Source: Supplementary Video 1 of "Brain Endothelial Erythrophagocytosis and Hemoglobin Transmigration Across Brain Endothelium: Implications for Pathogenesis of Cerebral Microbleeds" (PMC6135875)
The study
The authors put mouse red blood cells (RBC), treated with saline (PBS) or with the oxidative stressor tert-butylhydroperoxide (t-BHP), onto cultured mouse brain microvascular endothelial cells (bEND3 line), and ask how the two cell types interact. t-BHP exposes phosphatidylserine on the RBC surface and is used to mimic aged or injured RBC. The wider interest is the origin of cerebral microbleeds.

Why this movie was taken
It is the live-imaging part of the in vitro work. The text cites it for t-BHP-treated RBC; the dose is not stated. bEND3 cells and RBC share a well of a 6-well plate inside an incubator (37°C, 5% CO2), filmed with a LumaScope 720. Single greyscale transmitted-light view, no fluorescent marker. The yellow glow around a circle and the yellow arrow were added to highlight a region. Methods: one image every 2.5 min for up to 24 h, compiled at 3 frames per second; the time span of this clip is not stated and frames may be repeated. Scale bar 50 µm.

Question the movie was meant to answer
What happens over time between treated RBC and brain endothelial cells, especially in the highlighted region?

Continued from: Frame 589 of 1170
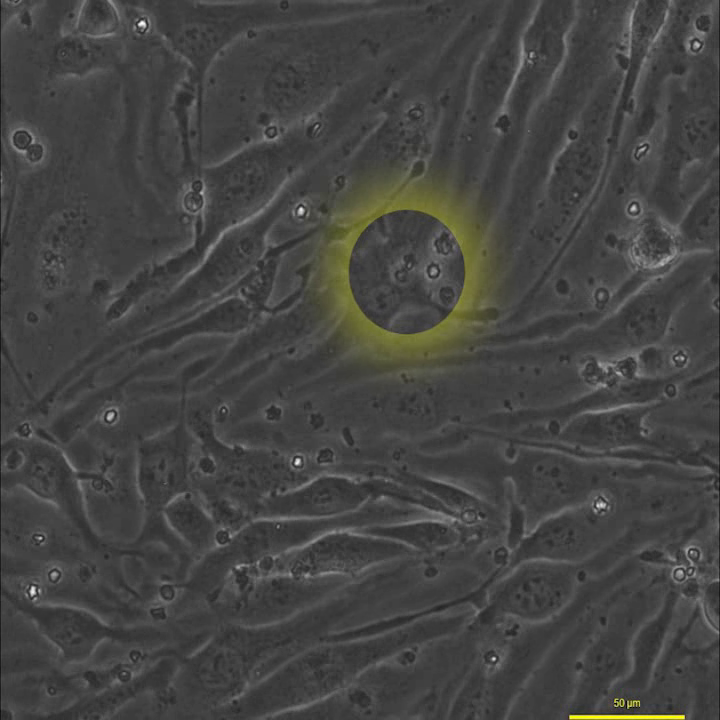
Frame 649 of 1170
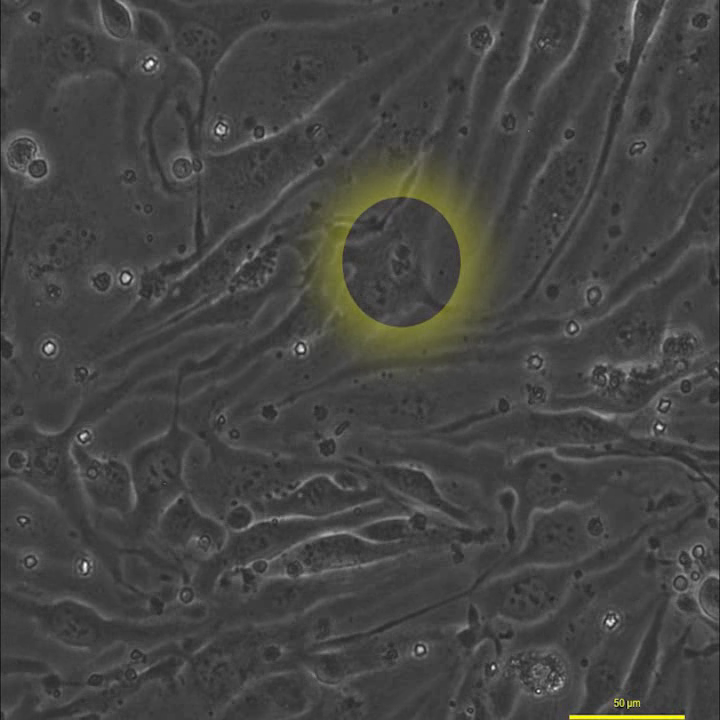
The endothelium keeps its grip on the highlighted red cell and its companion through what looks like an accidental wash. Early on, from one picture to the next, the bright third red cell, the crenated newcomer and the dark neighbour all left, and many loose red cells elsewhere changed places. A rounded granular cell, probably a poorly attached endothelial cell, vanished from the right side, and a similar one appeared lower down. Spread endothelial cells hardly moved, so the medium was probably disturbed rather than time skipped. The gathering I described was therefore not stable binding, whereas the pair's hold is real or the two are already inside the cell.

The dull pair then shifted about 4 µm and closed from about 8 to 5 µm apart, while an endothelial process beside it gradually shortened toward it. Their bright cores are almost gone: the upper one is now a dark body and the lower one a small ring. They still lie within the nuclear outline, which keeps its place beside the neighbouring spotted nucleus, so the pale border is not evidence of a membrane cup.

Below and to the right, a dark red cell moved steadily about 23 µm along an endothelial process, probably carried by it.

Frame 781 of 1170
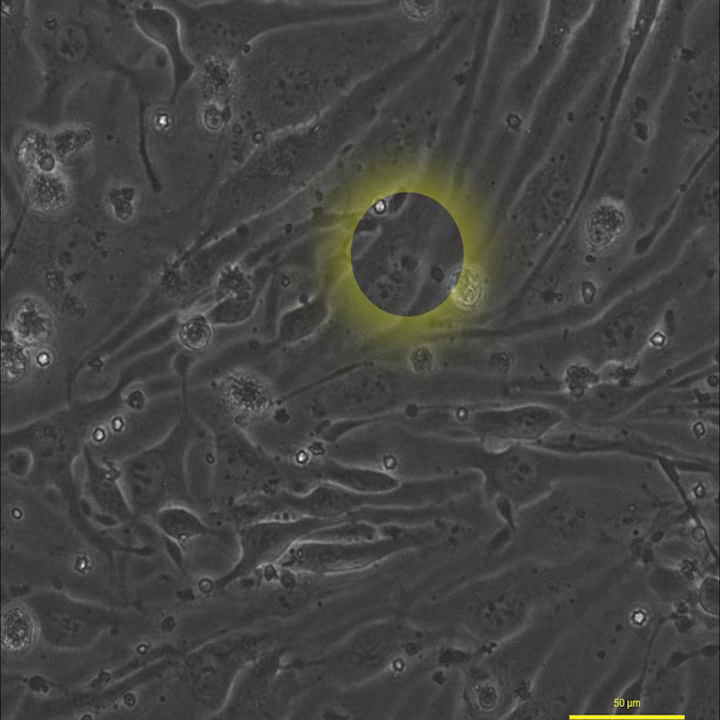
The highlighted red cell and its companion shrink into dark remnants that stay with the same endothelial nucleus. The lower one is reduced to a ring about 3–4 µm wide by mid-interval and then merges with the granules of the neighbouring nucleus. The upper one persists as a dark body, about 4–5 µm across, inside the nuclear outline to the end, drifting several µm down and back with it. Breakdown after uptake would fit this slow shrinkage in place; so would lysis and flattening on the surface. No closing cup is visible.

A second disturbance tests the hold: about a dozen rounded, granular cells, probably detached and dying endothelial cells, appear almost at once, one stopping beside the highlighted region, and loose red cells pass through, yet the dark body stays. Most spread endothelial cells also stay in place, so the granular cells were probably washed in rather than killed locally. A bright red cell later settles above the pair.

The endothelium is still remodelling. At upper left, long processes retract into club-shaped tips, and a pale round cell, large for a red cell, rises over 20 µm with one, probably towed. Left of the highlight, a granular, lumpy body compacts further and rounds up, suggesting stress or death.

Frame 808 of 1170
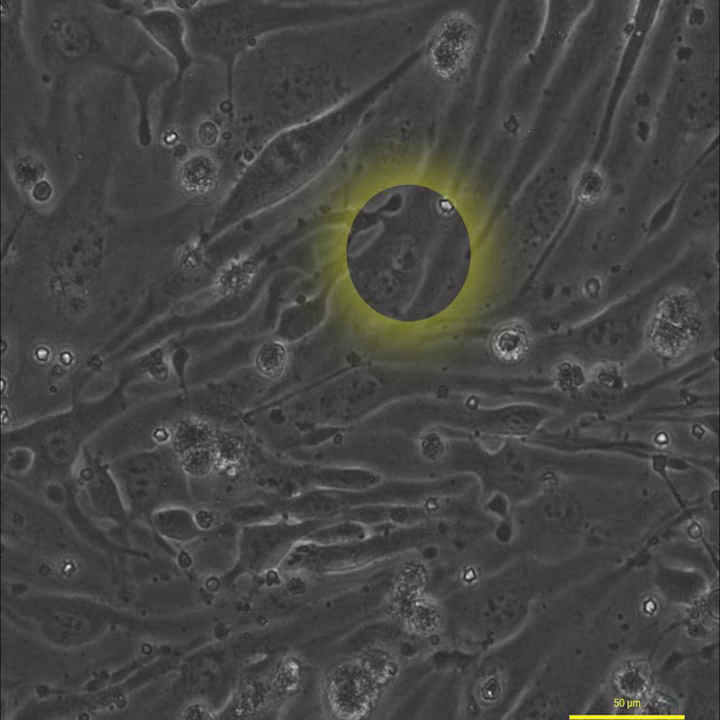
The endothelium still carries a dark remnant of the original pair, but keeps no visible hold on the new arrival. The bright red cell that had settled there slid about 28 µm to the region's far edge, so it had only paused. The remnant stays where it was, a dark body about 5 µm across within the nuclear outline, undisturbed by the wash. Whether it lies in the cell or on it cannot be told without depth.

Another sudden wash redistributed the rounded granular cells, mostly in the first half. The one beside the highlight seems to have left, and several collected in a clump below left. Most spread endothelial cells stayed put, again fitting loose, probably dying cells carried by the medium.

Local endothelial stress is also likely: the compacted body left of the highlight remained in place while its surface formed bright blebs, then turned granular again. At upper left, the club-tipped process shortened by about 20 µm, gradually rather than in the wash's jumps. A large endothelial cell above left draws into a bright-edged spindle, its nuclear outline disappears and dark material gathers across its middle, so it is probably entering mitosis rather than merely contracting.

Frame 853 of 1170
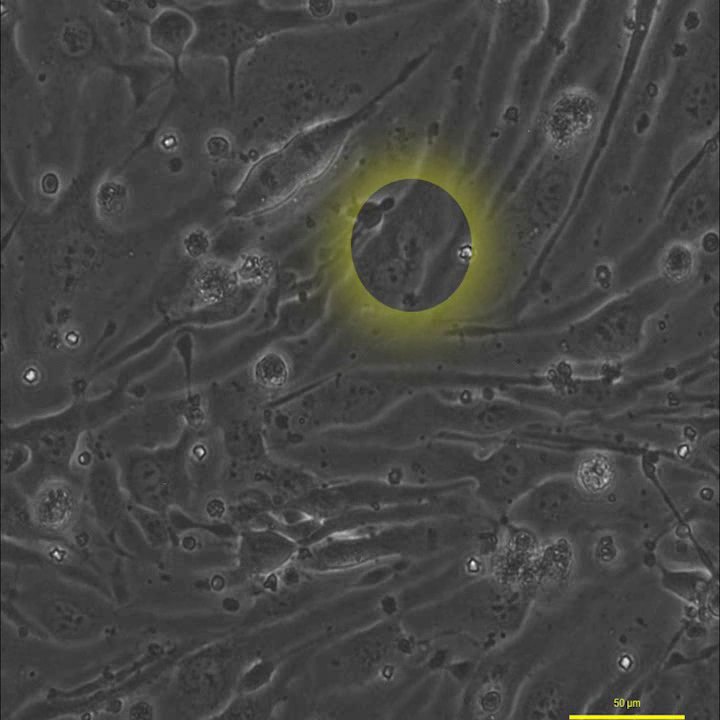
An endothelial cell goes through mitosis above left of the highlight. The spindle-shaped cell carries a dark bar across its middle for much of the interval, like a metaphase chromosome plate; near the end the bar splits into two that move apart along the cell, and a shallow furrow begins between them. Its edges brighten and its lower end draws in by about 15 µm as it rounds. Despite nearby dying cells, this layer can still proliferate.

A wash late in the interval separates firm from weak attachments. Most rounded granular cells relocate at once, and a large granular mass disappears from the right while another clump appears lower down. Yet two dark, lobed clumps on an endothelial process below the highlight, possibly red cell clusters or dying-cell fragments, stay within a few µm, so they are probably truly adherent. Before the wash, a granular round cell slid about 30 µm along a thin process without holding.

In the highlighted region, the bright red cell moved about 9 µm, paused, then shifted some 14 µm with the wash, still refractile: a weak, non-engulfed contact. Inside the nuclear outline, the dark remnant of the original pair breaks up into several spots midway, and I can no longer separate it from nucleoli. A dark body newly present at the region's lower edge probably arrived in the wash.

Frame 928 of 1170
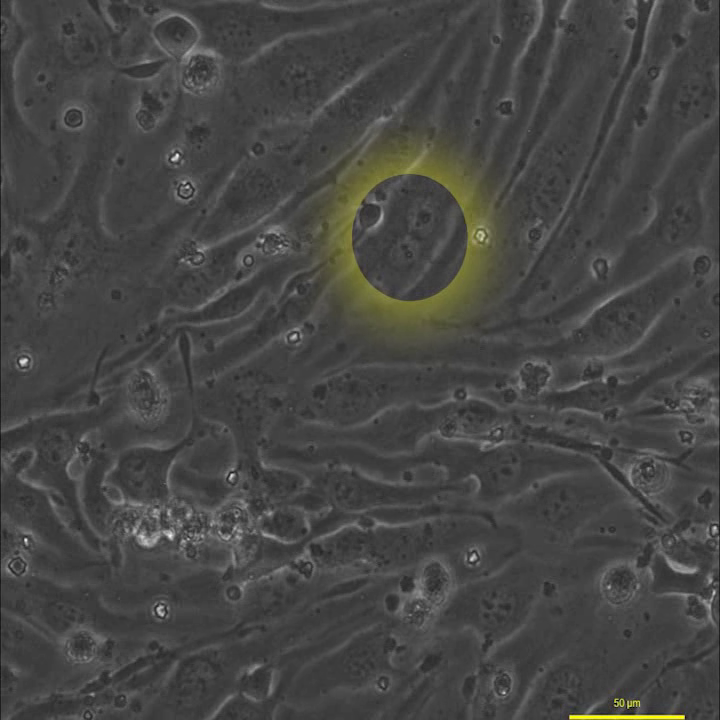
The endothelial cell above left completes its division. The furrow closes early, two rounded daughters lie end to end, and both flatten back into the layer within the interval. Washes still pass over this area, so dividing cells hold on where granular, dying ones do not.

In the highlighted region no engulfment is caught happening. Two pale-edged ovals with dark spots, side by side at first, move to roughly 15 µm apart: the neighbouring nucleus and the one that had carried the original pair. The upper one holds a dark mass about 4 µm across, larger than most spots in the lower one, so a red cell remnant beside or over that nucleus is possible, but clustered nucleoli would look similar. The bright red cell wandered about 30 µm out and back, ending just outside the region, so its contact stays weak. A dark body at the upper-left edge has gained a pale crescent, possibly a phase halo.

The two dark clumps below shifted together by about 10 µm, probably carried by their process, while a nearby strand lost its lower-right link. A large granular mass left the upper right; blurred, floating material was followed by a clump settled at lower left. This supports detached cells sedimenting from the medium, rather than dying where they land.

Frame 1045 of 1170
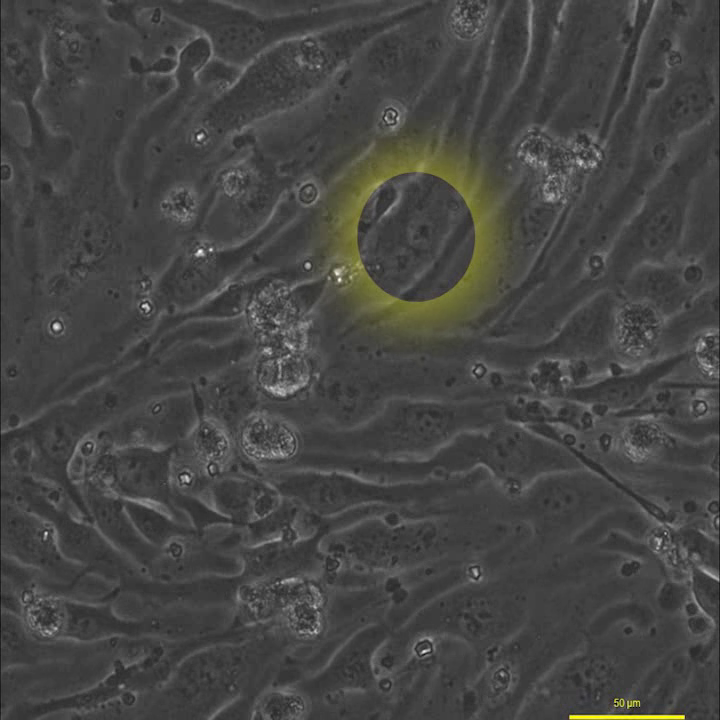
The endothelium holds onto a few objects while washes sweep away the rest. The granular clump at lower left vanished early, most rounded cells then held position mid-interval, and large clumps arrived late and nearly at once, again fitting detached cells carried by medium. A round, dark red cell arrived during the first half at a pale-edged endothelial process to the left and stayed there, apart from one swing of 10–15 µm out and back, and it remained through the late wash. That favours a flexible but firm attachment; uptake cannot be judged without depth.

In the highlighted region, the bright red cell left early. The two nuclear ovals remain, the upper with its dark mass still as distinct, the lower less sharply spotted. A red cell remnant beside the upper nucleus remains possible, but its own dark spots would fit too. The dark body at the upper-left edge has lengthened into a slanted spindle along a pale endothelial margin, so it is probably part of an endothelial process.

At lower left, an endothelial cell withdrew its thin spike by about 20 µm, mostly late.

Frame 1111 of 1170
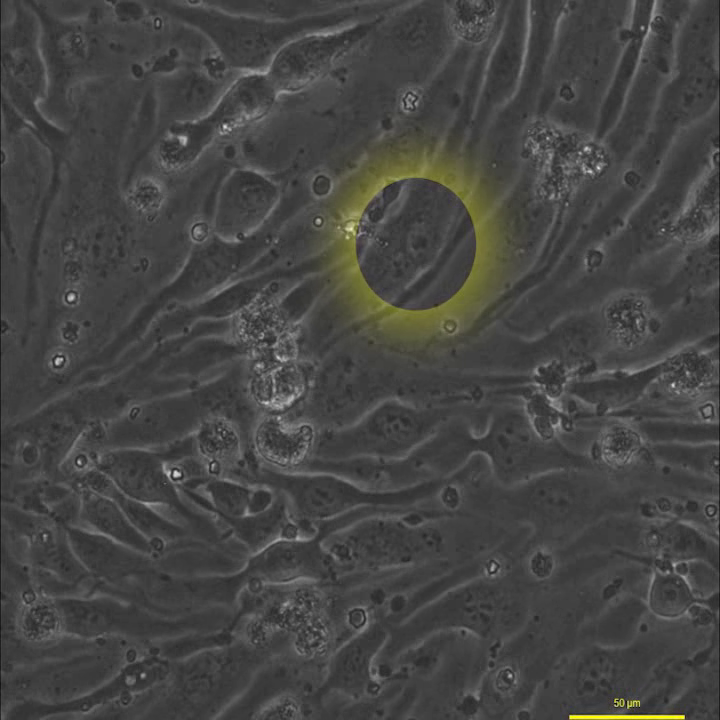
Another endothelial cell divides. At upper left, a broad cell loses its nuclear outline, gathers dark material into a bar across its middle, then shows two separating bars and, near the end, a deep furrow between two lobes. The layer is therefore still proliferating late in the recording, hours after red cells and dying cells accumulated on it.

Elsewhere the endothelium pulls attached material along gradually. The dark, round red cell left of the highlighted region crept about 7 µm, while a small bright red cell and granular debris below it moved about 20 µm the same general way, mostly early, then slowed and stopped beside the region. This decelerating path fits transport by a moving endothelial surface better than a single wash.

Inside the region, the dark mass keeps its contrast within a pale-edged oval, beside a second, fainter spotted oval. Both look like nuclei, which favours nucleoli over an internalised red cell without excluding one.

At lower right, an endothelial cell lost its long strand by mid-interval and its body now looks rounded with short processes. Left of the region, another compacted into a polygon, while a refractile red cell near its tail stayed within a few µm. A nearby granular cell became crescent-shaped early, possibly by turning over; its notch is not evidence of uptake.

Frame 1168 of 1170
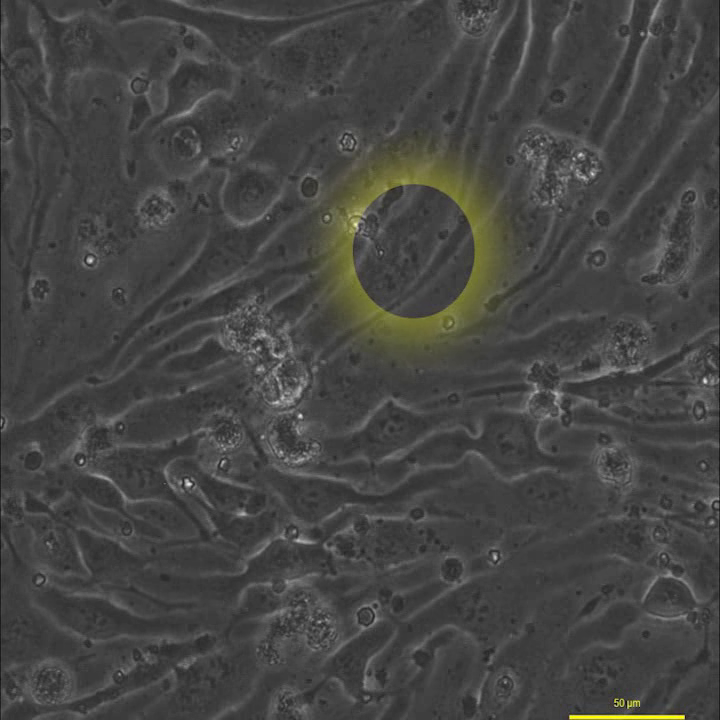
The endothelium ends the clip still dividing, spreading and holding some red cells, but engulfment in the highlighted region has not been demonstrated. The upper-left cell finishes cleaving early; its two daughters separate and flatten back into the layer. The polygonal cell thickened and its bright rim later faded, probably a contraction followed by respreading, since it did not divide.

In the region, the dark mass fades only slightly and shrinks within its pale-edged oval, until it is hard to tell from the spots of the neighbouring nucleus. The original pair dulled, shrank and merged with this nuclear area rather than leaving it, which could mean uptake and breakdown, or lysis and flattening on the surface. The debris at the region's left edge moved about 7 µm inward early, then stayed with its short beaded strand, as if attached.

Nearby, the dark red cell left of the region moved only about 5 µm, while a bright crenated one drifted about 30 µm in steps. The refractile red cell I described as staying near the polygonal endothelial cell slid roughly 30 µm away, so its hold was temporary. Division and contraction both move the endothelial surface, and could tow, release or cover bound red cells.

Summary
Brain endothelial cells form a motile, dividing layer, and oxidised red cells settle on it without flow. Early on most red cells roamed with the medium, while the highlighted one slid beside and then onto an endothelial nucleus (by about frame 45) and stopped. A crenated companion joined it by 109. From 151 the two pivoted and opened slightly but kept their place over that nucleus as neighbours left. The highlighted cell's bright core dimmed from about 220, briefly rebrightened near 407 and was almost gone by 637, while free red cells stayed bright. The pair moved with the nuclear area (493–649) and survived washes near 597 and 737. The lower one shrank to a ring by about 710 and merged with nuclear granules; the upper remained a dark body until about 815, then became inseparable from nucleoli. Meanwhile four endothelial cells visibly divided (about 389, 479, 859 and 1113), and granular rounded cells, probably detached and dying, accumulated mainly after 735. The clip holds about 243 distinct pictures, so at 2.5 min each it spans roughly 10 h, or half a minute per frame, if none were skipped.

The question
The movie answers this partly. It supports long, firm retention of two treated red cells over an endothelial nucleus: they travelled with it for hours and resisted washes that removed their neighbours. Their slow loss of refractility and shrinkage in place is what uptake and breakdown would look like, but lysis and flattening on the surface fit too. I saw no closing membrane cup. The pale oval around the pair resembles the adjacent nucleus and was already present before the red cell reached it, so it is probably the nucleus below and not a vacuole. In later work on the same cell line, 12–15% of t-BHP-treated red cells overlapped the nuclear stain and about a quarter lay in endosomes (PMC8365766), so this position suits uptake without proving it. Passage across the endothelium is not shown. Without depth, a phosphatidylserine label or PBS-treated cells here, neither mechanism nor dependence on t-BHP can be judged; in that work PBS-treated cells were not significantly engulfed.

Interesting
Endothelial movement can tow red cells. One stayed still until a thick process withdrew, followed it for about 60 µm (193–313), stayed beside a cell that then divided (389–393), and moved back over one daughter by 454. I am fairly confident of attachment, unsure of the tether. Masking phosphatidylserine with annexin V cut adhesion of such red cells by 78% elsewhere (PMC8365766); adding blebbistatin here would separate adhesion from traction.

Red cells went dull in two ways. The highlighted pair dimmed over hours, whereas the towed cell turned from refractile to a pale ring within minutes (489–499), as in lysis. Slow loss may mark uptake or gradual leakage; confidence is low. Membrane-labelled red cells, an endothelial membrane reporter and confocal z-stacks, with haemoglobin absorbance, could tell these apart.

Death and division coexist. Rounded granular cells became abundant after 735 and one attached body blebbed near 801, yet neighbours completed mitosis. Many granular cells arrived in sudden washes, so local counts mislead. Red cells did not lower viability of this line in other work (PMC8365766); caspase and viability dyes across PBS-treated, t-BHP-treated and red-cell-free wells would test the cause here.

